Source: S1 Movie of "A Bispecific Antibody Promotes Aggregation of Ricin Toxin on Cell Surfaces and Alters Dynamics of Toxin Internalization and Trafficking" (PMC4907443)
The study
The authors test whether engineered antibodies (a bispecific one, JJX12, and a homodimer, JNA6) that bind ricin, a plant toxin that attaches to galactose-containing receptors on the cell surface, change how the toxin is taken up and moved inside human cells.

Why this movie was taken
It is the no-antibody condition, to be compared with companion movies in which ricin was pre-mixed with an antibody. Live A549 cells (human lung epithelial line) were given ricin-FITC (green) for 20 min at 37°C, washed, and filmed. Red is an RFP-tagged Golgi-resident enzyme (N-acetylgalactosaminyltransferase) used to label the trans-Golgi network (TGN); it was introduced by transient transfection. Single panel, two-colour overlay, 60x objective on an inverted fluorescence microscope. The caption gives a total length of 120 min (the methods mention 60 min of imaging); the file has 30 frames. No clock or scale bar is visible in the frames shown.

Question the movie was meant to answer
Where is ricin in the cells over time, and how does its position relate to the TGN marker?

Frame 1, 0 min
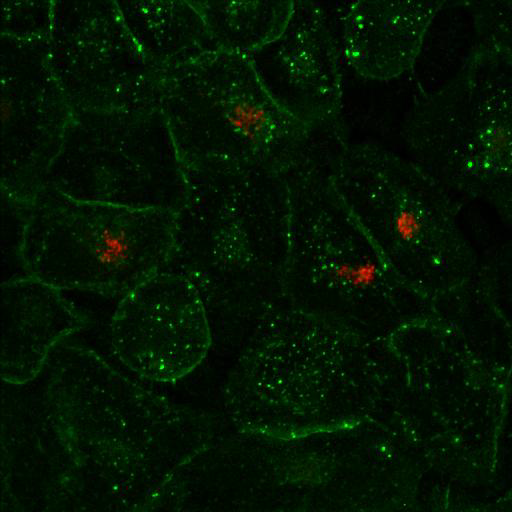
These A549 lung epithelial cells are taking up ricin. From other work, the toxin's B chain binds galactose-bearing glycoproteins and glycolipids and is endocytosed with them. Most then recycles or goes to lysosomes, while a small share travels through the TGN to the ER, from where the A chain enters the cytosol and inactivates ribosomes. Without antibody, this movie asks how readily ricin reaches the compartment marked by the RFP-tagged Golgi enzyme, the baseline for JJX12 and JNA6.

After the 20 min pulse, ricin is split between the surface and early stages of uptake. Ricin-FITC still lines the plasma membrane, most clearly where neighbours touch and around rounded cells, so much receptor-bound toxin probably remains outside. It also fills many puncta, most likely endosomes, scattered in some cells and gathered near the cell centre in others. Four cells clearly express the Golgi marker, as expected from transient transfection, each with a compact, patchy Golgi. In three of them, ricin puncta crowd beside the Golgi with little evident overlap; the fourth has few nearby. Ricin has therefore reached the Golgi's neighbourhood, probably in pericentriolar endosomes, but delivery into it is not yet evident. FITC dims in acid, so ricin in late endosomes or lysosomes may be under-represented.

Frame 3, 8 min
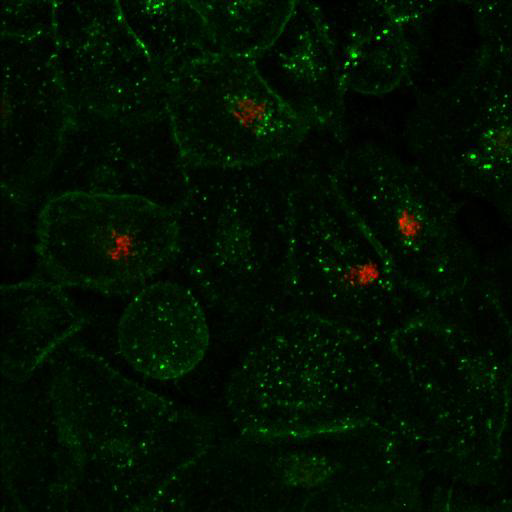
Ricin is leaving cell contacts while it gathers around the Golgi, the pattern expected when surface toxin is endocytosed and its endosomes are hauled inward, probably by dynein along microtubules. Ricin-FITC fades along several contacts, losing about two thirds of its signal between the two neighbouring marker-positive cells by 8 min, while puncta beside the Golgi of the uppermost marker-positive cell become brighter and more crowded, with roughly 40% more signal there. Bleaching alone would dim both pools, although recycling or release of surface ricin could also thin the membrane signal. Some cells also change outline: the marker-positive cell beside the round cell trades straight-sided contacts for a rounded edge of its own, so cell retraction or a shift in focal height may explain part of the lost contact signal.

In the marker-positive cell furthest toward the open gap, puncta now sit at both ends of the Golgi, one cluster having appeared by 4 min. Ricin still borders the marker rather than clearly merging with it, so arrival next to the Golgi is not yet entry. Cells differ: the marker-positive cell beside the round cell keeps ricin mainly at its edge, with few puncta near its Golgi, suggesting slower uptake or inward transport.

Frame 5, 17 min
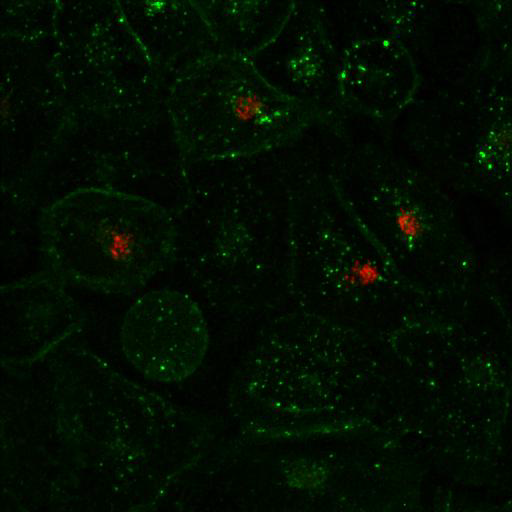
Ricin endosomes beside the Golgi appear to be coalescing, as expected when early endosomes meet near the centrosome, fuse and mature. In the uppermost marker-positive cell, the loose swarm of ricin puncta becomes a few larger, brighter bodies along one side of the Golgi by 17 min, while those on the opposite side thin out. Tight clustering below the resolution limit would look the same. In the marker-positive cell nearest the gap, ricin keeps its small group against one Golgi end, with further puncta loosely spread beyond the other end.

The toxin still abuts the enzyme marker without convincing overlap, so these are probably sorting or late endosomes rather than TGN. A small TGN-bound fraction could be too dim to see.

Surface ricin persists at several contacts, so uptake is incomplete. The marker-positive cell beside the round cell still lags, with only faint ricin near its Golgi. The round cell's rim fades into its interior, perhaps from internalization, but a focus shift could explain it.

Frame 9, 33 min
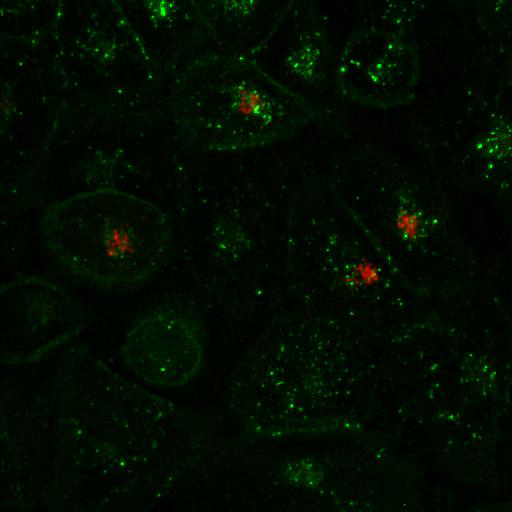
Ricin endosomes keep converging on the Golgi and now surround it more fully. In the marker-positive cell nearest the gap, puncta loosely spread to one side of the Golgi at 17 min draw in by 25-29 min, and ricin then borders several of its faces, consistent with continued minus-end-directed transport. In the uppermost marker-positive cell, puncta again flank both sides, and one bright body presses into the Golgi's edge from about 25 min. This is the closest contact so far, but stacking in depth could mimic overlap, so TGN entry remains unproven. A rounded unmarked cell at the gap's edge likewise starts to draw the bright bodies near its rim toward its centre.

The bright bodies beside the uppermost cell's Golgi break up into smaller puncta by 21 min, so the earlier coalescence was probably reversible clustering more than lasting fusion.

Several contacts continue to fade. The lagging cell keeps its rim, but a faint ring of small ricin puncta is building around its Golgi, more than doubling the signal seen there at 8 min, so it is slow rather than inactive. The lower round cell narrows slightly from 29 min with its rim visible again, so its earlier rim loss was probably a focal-plane effect, not internalization.

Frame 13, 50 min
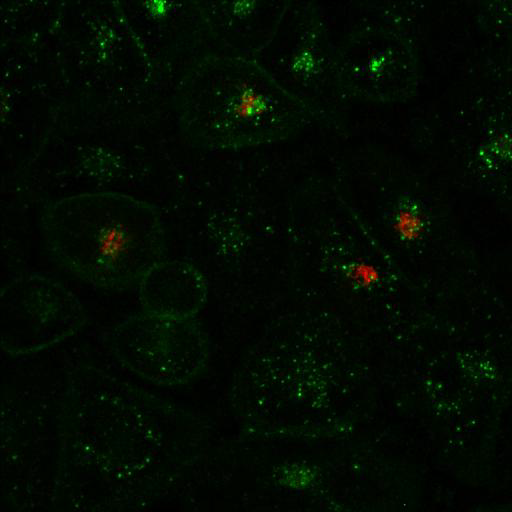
Ricin endosomes are still being concentrated beside the nucleus, and ricin now occupies part of the area marked by the Golgi enzyme. In the uppermost marker-positive cell, the bright body that pressed on the Golgi now lies within its outline, with smaller ricin bodies among the marker patches; the outline holds a bit under half of the local ricin, up from about 30% at 25 min. The Golgi of the cell nearest the gap also acquires some mixed signal. This could be the start of delivery to the TGN, but ricin spots do not follow the enzyme patches in detail, so endosomes packed between or above Golgi elements would look alike. In the marker-positive cell across the contact, ricin mostly stays alongside.

The lagging cell keeps adding ricin around and among its Golgi patches, so its transport was slow, not blocked. The unmarked cell at the gap's edge gathers its puncta into one compact cluster as its rim dims, while other cells keep theirs dispersed.

A second ricin-lined sphere emerges beside the lower round cell from about 37 min. The ricin-lined boundary between them suggests division, but the smaller sphere's dark interior, with its few puncta held against the far rim, could instead mean a large bleb.

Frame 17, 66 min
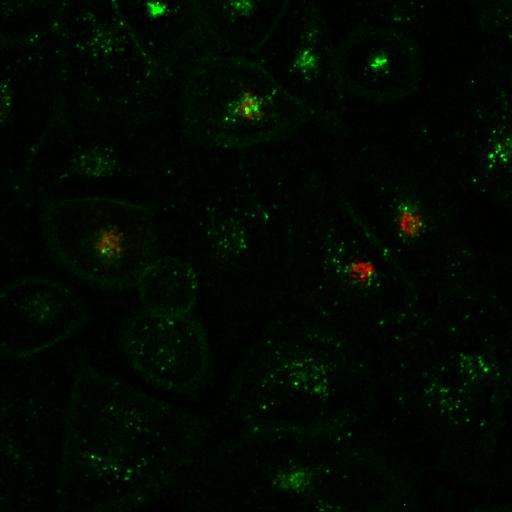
Ricin is now staying within the Golgi region rather than only collecting beside it. In the uppermost marker-positive cell, ricin spreads among the enzyme-marked patches by 54 min and remains mixed with them through 66 min, while outlying puncta become fewer and draw closer; its pool is now centred almost exactly on the Golgi, and about 60% of the local ricin lies within the Golgi outline. This shows that both share one juxtanuclear area, not that they share membranes: within that area bright ricin spots do not match the enzyme patches more than chance placement would give, as expected if pericentriolar endosomes are packed among Golgi elements. Other work places this enzyme family across the Golgi stack, so overlap alone would not single out the TGN, and ricin in TGN lacking the enzyme would also fail to match.

Cells still differ. The lagging cell has caught up, its Golgi-associated ricin nearing a plateau with mixed signal, whereas the cell nearest the gap holds much of its ricin as a cap on one side. Its marker-positive neighbour keeps most puncta alongside. An unmarked cell compacts its cluster further, suggesting that inward transport continues.

The smaller sphere shrinks slightly and stays attached, leaving division or a bleb unresolved.

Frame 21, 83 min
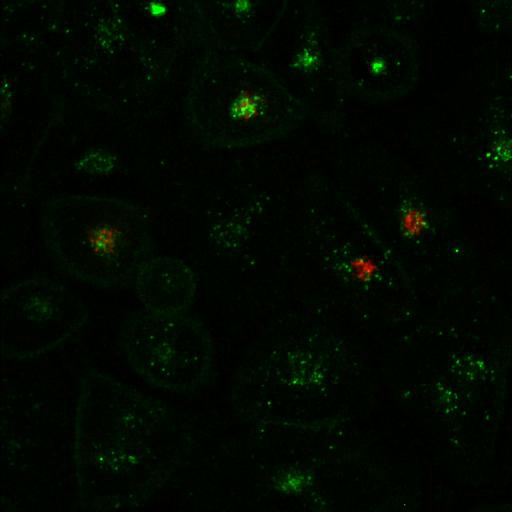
Ricin is consolidating into a tighter juxtanuclear pool, so inward transport continues while few new carriers are visible at the periphery. In the uppermost marker-positive cell, the puncta trailing from both sides of the Golgi at 66 min are drawn into one dense cluster by about 74 min, which then holds, and the amount of ricin gathered there reaches its plateau at about three times the starting signal. The cluster still overlies most of the Golgi but begins to shift toward one side, leaving some enzyme patches at its margin. Ricin could therefore be in TGN beside enzyme-rich cisternae, or in endosomes packed against them.

In the cell nearest the gap, the one-sided cap loosens and ricin comes to surround the Golgi, with some mixed signal inside it. Its neighbour still keeps most ricin alongside, and the formerly lagging cell retains its mixed signal. An unmarked cell rounds up its elongated cluster, probably by the same centripetal transport.

In the smaller of the paired spheres, puncta leave the far rim and gather near the centre from about 70 min, and by 74-83 min the larger forms a loose central group with scattered puncta around it. Both thus appear to rebuild a centre for their endosomes, which favours two daughter cells over a bleb, though no chromosomes are labelled to confirm it.

No ER-like spread is evident, though a small ER-bound share could be too dim.

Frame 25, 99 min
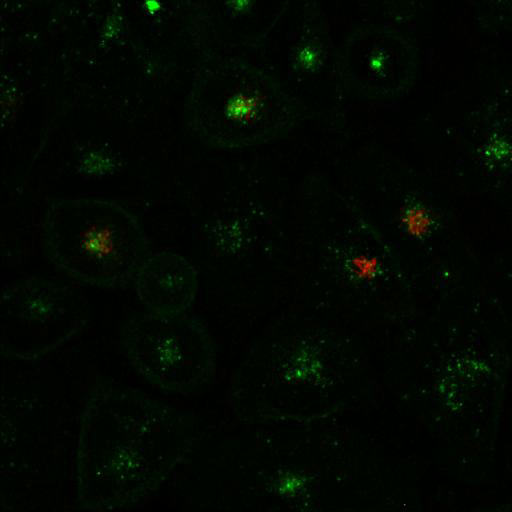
Ricin transport is now mostly late centripetal consolidation, with slower unmarked cells catching up. An unmarked cell near the uppermost marker-positive cell draws its trailing puncta into one cluster, another joins two separate groups into an arc, probably along its nucleus, and a broad cell with widely scattered puncta gathers them more tightly.

In the cell nearest the gap, the Golgi signal becomes more mixed from about 91 min, with ricin specks inside and a halo outside, and nearly 60% of the local ricin lies within the Golgi outline, up from about 40% at 83 min. Total ricin there has meanwhile fallen by about a quarter since 33 min, so this looks like redistribution or loss of outer puncta, not a fresh wave of arrival; slow delivery to TGN and endosomes interleaved among cisternae both fit. Its neighbour still holds ricin mainly alongside, although outlying puncta thin. The uppermost cell's dense cluster persists and becomes more offset from many enzyme patches, so much of its ricin is probably not in enzyme-rich cisternae.

In the paired spheres, the larger tightens its loose group into a compact central swarm by 95-99 min, and the smaller keeps its faint central group, as expected of daughters reassembling juxtanuclear endosomes.

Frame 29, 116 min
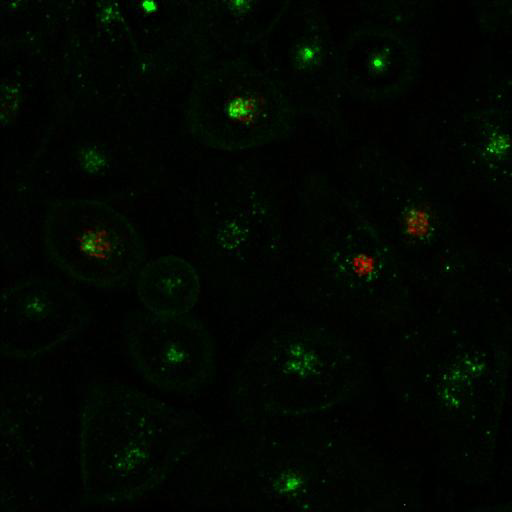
Ricin has nearly settled into a juxtanuclear pool, with only local tightening of endosomes still visible. The larger paired sphere compacts its swarm into a small cluster by 112-116 min, and the smaller keeps its faint central group, in line with two daughters rebuilding their endosomes. An unmarked cell beyond the formerly lagging cell also rounds up its broad cluster.

Proximity still does not equal mixing. In the formerly lagging cell, ricin separates to one side of the enzyme patches by about 108 min and stays there. The uppermost cell's dense cluster becomes similarly offset, its centre displaced by nearly a fifth of the Golgi's width. Two separate cells thus sort ricin from enzyme within one juxtanuclear region. The cell nearest the gap retains ricin specks among its Golgi patches, while its neighbour's Golgi becomes more compact yet remains ringed by separate puncta.

Several cells, including the uppermost and formerly lagging ones, now show a visibly smaller ricin-lined outline, roughly 40% less in area than at 8 min. They may be retracting and rounding up, or the focal plane may lie higher in them; either would help make the juxtanuclear pools look compact.

Without antibody, ricin therefore readily reaches the Golgi region, but TGN and closely packed endosomes remain indistinguishable here. Faint rims persist, so some toxin probably remains at the surface.

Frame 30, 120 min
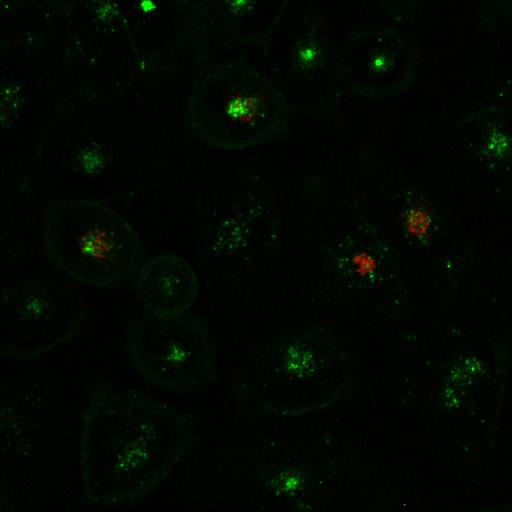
Ricin distribution has reached a near-steady state: over these last 4 min the endosomes reshuffle locally, but no pool visibly moves between compartments. The uppermost and formerly lagging cells keep their ricin offset to one side of the enzyme patches. The cell nearest the gap keeps ricin mixed into one side of its Golgi, with loose puncta outside, while its neighbour's compact Golgi is still bordered by separate puncta, one bright body sitting at its edge. Small rearrangements in unmarked clusters probably reflect short-range endosome motility rather than further net inward transport.

Faint surface rims remain, so not all the toxin has been internalized or released. No ER-like spread is visible, and the marked Golgi stay compact, with no obvious sign of fragmentation from intoxication. The no-antibody baseline is therefore efficient juxtanuclear accumulation with variable Golgi overlap; how much ricin truly enters the TGN, or travels beyond it, remains unresolved.

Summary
A549 cells bind ricin at the surface, internalize it and gather the endosomes carrying it beside the nucleus, probably by dynein along microtubules. At 0 min, after the 20 min pulse, ricin lined cell contacts and filled scattered puncta, some already beside the Golgi. Contacts faded mostly in the first 8-17 min while puncta clustered reversibly around the marked Golgi; uptake, recycling, release, bleaching, cell retraction and focus could all thin the surface signal. From about 50 min ricin occupied part of the Golgi outline in some cells, and by 66 min it was interleaved with enzyme patches in the uppermost and formerly lagging cells. Ricin around those two Golgi rose about threefold, then levelled off by 66-83 min. By 83-99 min most cells had a consolidated juxtanuclear pool, including unmarked cells, so expressing the marker enzyme is not required. By 120 min the distribution was nearly steady, with faint surface rims remaining and ricin offset from the enzyme in several cells. No ER-like spread or obvious Golgi fragmentation was seen, but several ricin-lined cell outlines became smaller, through retraction or a change in focal height. These times rest on the caption's 120 min; the methods mention 60.

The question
The movie answers this partly. Location over time is clear: ricin shifts from surface and scattered puncta (0 min) to beside the Golgi (17-33 min), then to a compact juxtanuclear pool (66-120 min). Its relation to the TGN marker is less clear. In the uppermost cell the share of local ricin inside the Golgi outline rises from about 30% to 60-70%, and the two pools are best centred on each other at 58-66 min, but in no cell do ricin spots follow the enzyme patches in detail more than chance placement would give. Ricin is offset to one side in the uppermost and formerly lagging cells from about 108 min. The cell nearest the gap gains mixed signal late while losing total ricin, and its neighbour's ricin mostly borders the Golgi. In the companion movie with a late-endosome marker, ricin spots do follow the marker slightly better than chance. TGN entry is plausible but unproven: packed endosomes could look alike, a small TGN share could be hidden, and the enzyme may label cisternae beyond the TGN. Any antibody effect needs quantified comparison across many cells, since each companion movie shows only one field.

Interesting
1. Ricin and enzyme patches separate within one juxtanuclear region after apparent mixing (uppermost and formerly lagging cells, 66 versus 108-120 min). Ricin could occupy recycling or late endosomes, or TGN apart from enzyme-rich cisternae. The offset is fairly certain, its identity is not. Test with TGN46, Rab11 and LAMP1 at super-resolution, and a sulfation-site ricin to report TGN arrival, an assay already used with ricin (PMC4779987).

2. Cells differ in timing and compactness: some form one tight spot by 66 min, while a central unmarked cell remains dispersed at 120 min. Microtubule organization, cell-cycle stage, receptor load or how far each cell has rounded up could explain this. The difference is clear, the cause a guess. Test with tubulin and cell-cycle reporters, z-stacks, and dynein inhibition.

3. A round cell becomes two attached spheres from about 37 min. Puncta in the smaller first line its far rim, then move to its centre from about 70 min, while the larger forms a central group by 74-83 min that is compact by 112 min. Division could partition ricin endosomes between daughters, which then regather them. I am moderately confident; a bleb is less likely. Test with a live chromatin label and z-stacks.

